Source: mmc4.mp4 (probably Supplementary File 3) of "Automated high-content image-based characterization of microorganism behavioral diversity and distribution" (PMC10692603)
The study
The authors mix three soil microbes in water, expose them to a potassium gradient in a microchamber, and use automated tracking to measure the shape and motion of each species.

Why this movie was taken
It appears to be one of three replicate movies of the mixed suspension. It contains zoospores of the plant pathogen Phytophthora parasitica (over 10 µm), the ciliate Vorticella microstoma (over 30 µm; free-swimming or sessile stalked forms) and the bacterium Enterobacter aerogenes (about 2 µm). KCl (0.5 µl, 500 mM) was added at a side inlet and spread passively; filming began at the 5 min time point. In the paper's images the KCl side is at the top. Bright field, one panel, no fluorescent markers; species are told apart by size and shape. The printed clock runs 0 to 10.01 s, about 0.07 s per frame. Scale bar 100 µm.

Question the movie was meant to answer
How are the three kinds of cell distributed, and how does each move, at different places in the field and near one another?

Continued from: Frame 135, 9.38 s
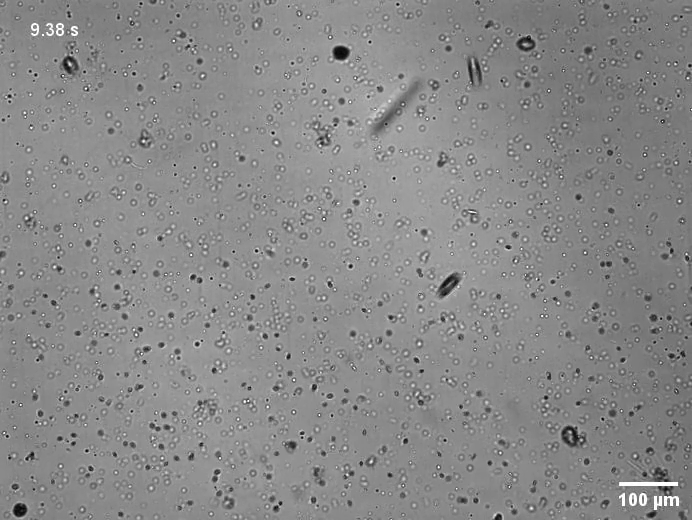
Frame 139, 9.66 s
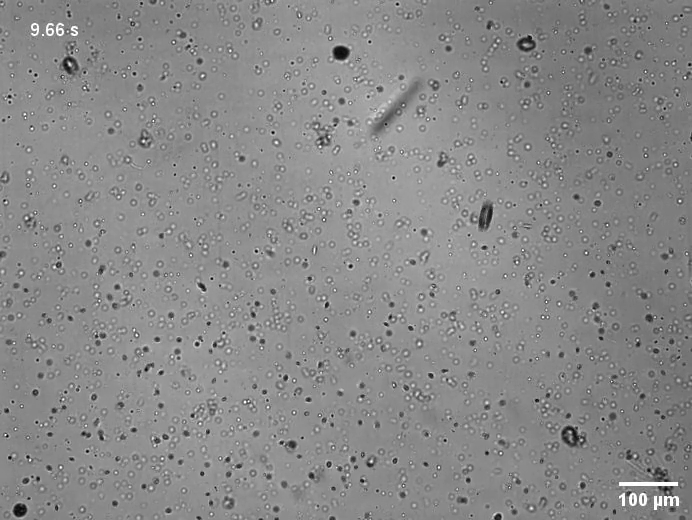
The follower's wide bend proves to be one more swing of its helical path, not the start of a turn away from potassium. Over 0.28 s this probable *Vorticella* telotroch rotates its heading from about 45° off the gradient back to roughly 12°, toward the presumed KCl side. Its body axis turns with it and its speed stays near 480 µm/s, so ciliary thrust was never interrupted. The leader reaches and leaves the KCl-side edge at about 530 µm/s, still swaying and without braking. Both cells therefore swim up the gradient with no visible avoidance, though what the leader does beyond the field is unknown.

A dark swimmer, probably a zoospore, comes within about half a ciliate length of the follower and crosses just behind it. It keeps its crosswise course, easing from about 165 to 125 µm/s, so the ciliate's wake neither tows nor clearly deflects it. The pale, slender swimmer holds about 340 µm/s while losing contrast, perhaps changing depth. Zoospores remain scarce toward the KCl.

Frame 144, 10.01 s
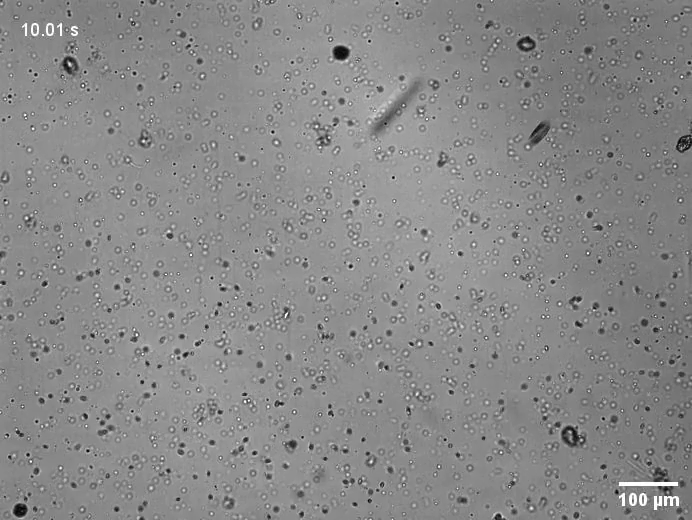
The last ciliate completes a full cycle of its helical path, with ciliary thrust never interrupted. Its heading swings from about 12° to nearly 48° off the gradient by 9.94 s and then starts back, at roughly 460–530 µm/s with body axis following. The last wide bend came about 0.55 s earlier, close to the second ciliate's rhythm, so the repeat favours built-in helical swimming over a potassium-triggered turn.

The zoospore that crossed its wake carries on at about 120 µm/s, bending gently away from the KCl. The pale, slender swimmer holds roughly 340 µm/s until it meets or overlaps a dark cell at 10.01 s.

A granular body at least 25 µm across edges into view on the sparse side at about 70 µm/s. Nearby rings stay put, so bulk flow is unlikely; it may be a slow ciliate or a clump moved by attached swimmers.

The edge of the zoospore population still lies about 400–450 µm from the KCl-side edge of view, where it was at the start. Cells swimming at over 100 µm/s would have blurred it within seconds had they not kept turning back, which fits potassium repulsion. The ciliates, meanwhile, show no consistent avoidance. Ten seconds cannot show how the zoospore boundary first formed.

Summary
Three kinds of cell share a presumed potassium gradient. Zoospores run nearly straight at about 110–140 µm/s in the half away from the presumed KCl side. Their population ends at a steep edge about 400–450 µm from the KCl-side border of view. Cells that reach it slow, turn and swim back, so the edge holds from 0 to 10.01 s. No stable aggregate forms.

Ciliates, probably *Vorticella* telotrochs, usually swim at 400–550 µm/s. The first stops and reorients repeatedly (2.5–4.0 s), then runs crosswise. The second bends rhythmically toward the KCl, makes two stop-and-turns (about 4.2 and 4.9 s), and retreats through the zoospores by 6.9 s. The third swims up the gradient and leaves without braking. Another comes down from 5.74 s. In the far corner one stops and turns twice (8.2–8.7 s). Two more swim up; one leaves by 9.66 s and the other is still weaving at 10.01 s. One large attached body on the KCl side draws specks in and returns them in paired vortices throughout, as a feeding *Vorticella* does. The other large bodies never recoil, and most pale rings stay put.

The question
Answered for zoospores and ciliates. Of the zoospores heading toward the KCl, only about one in six soon turns back deep in the population, but about four in five do so 420 µm from the KCl-side border. Median speed falls from about 110 µm/s deep in the population to 75–90 µm/s near the edge. Both fit potassium repulsion; in other work potassium slows zoospores and redirects them at once (PMC9068220). The inlet's position is inferred, and how the edge formed was not filmed. Telotrochs cross the edge freely: two pass head-on at 3.29 s, one turns near the KCl around 4.2 s, and two climb the gradient at 8.82 s. They show no consistent avoidance. Near ciliates, zoospores neither scatter nor are visibly towed (9.03–9.66 s). *Enterobacter* is not answered: most drifting specks move at only a few µm/s, faster in the feeding currents, and cannot be identified.

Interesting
1. The zoospore edge is maintained by turning. The other two replicates show the same swimming speeds with a thinning zone that reaches nearer the KCl-side border, so the turning distance may follow how far potassium has spread. Confidence is high for the turning, moderate for potassium as cause; matched sodium chloride and no-salt controls, with a dye marking the gradient, would test it.

2. Telotrochs bend alternately with a cycle of about 0.35–0.55 s while staying elongated, suggesting a built-in helical path. Confidence is fairly high for the rhythm, lower for the helix, because depth is unseen. Three-dimensional tracking without KCl would test it.

3. Stop-and-turns occur near the KCl (4.2–5.0 s), mid-field, and twice in the far corner (8.2–8.7 s), and an attached cell keeps pumping where zoospores will not go. *Vorticella* may therefore tolerate potassium that repels zoospores, its stops being spontaneous or contact-triggered changes in ciliary beat. Confidence is low for that mechanism; turning and pumping rates could be compared across uniform potassium levels, with and without calcium-channel blockers.

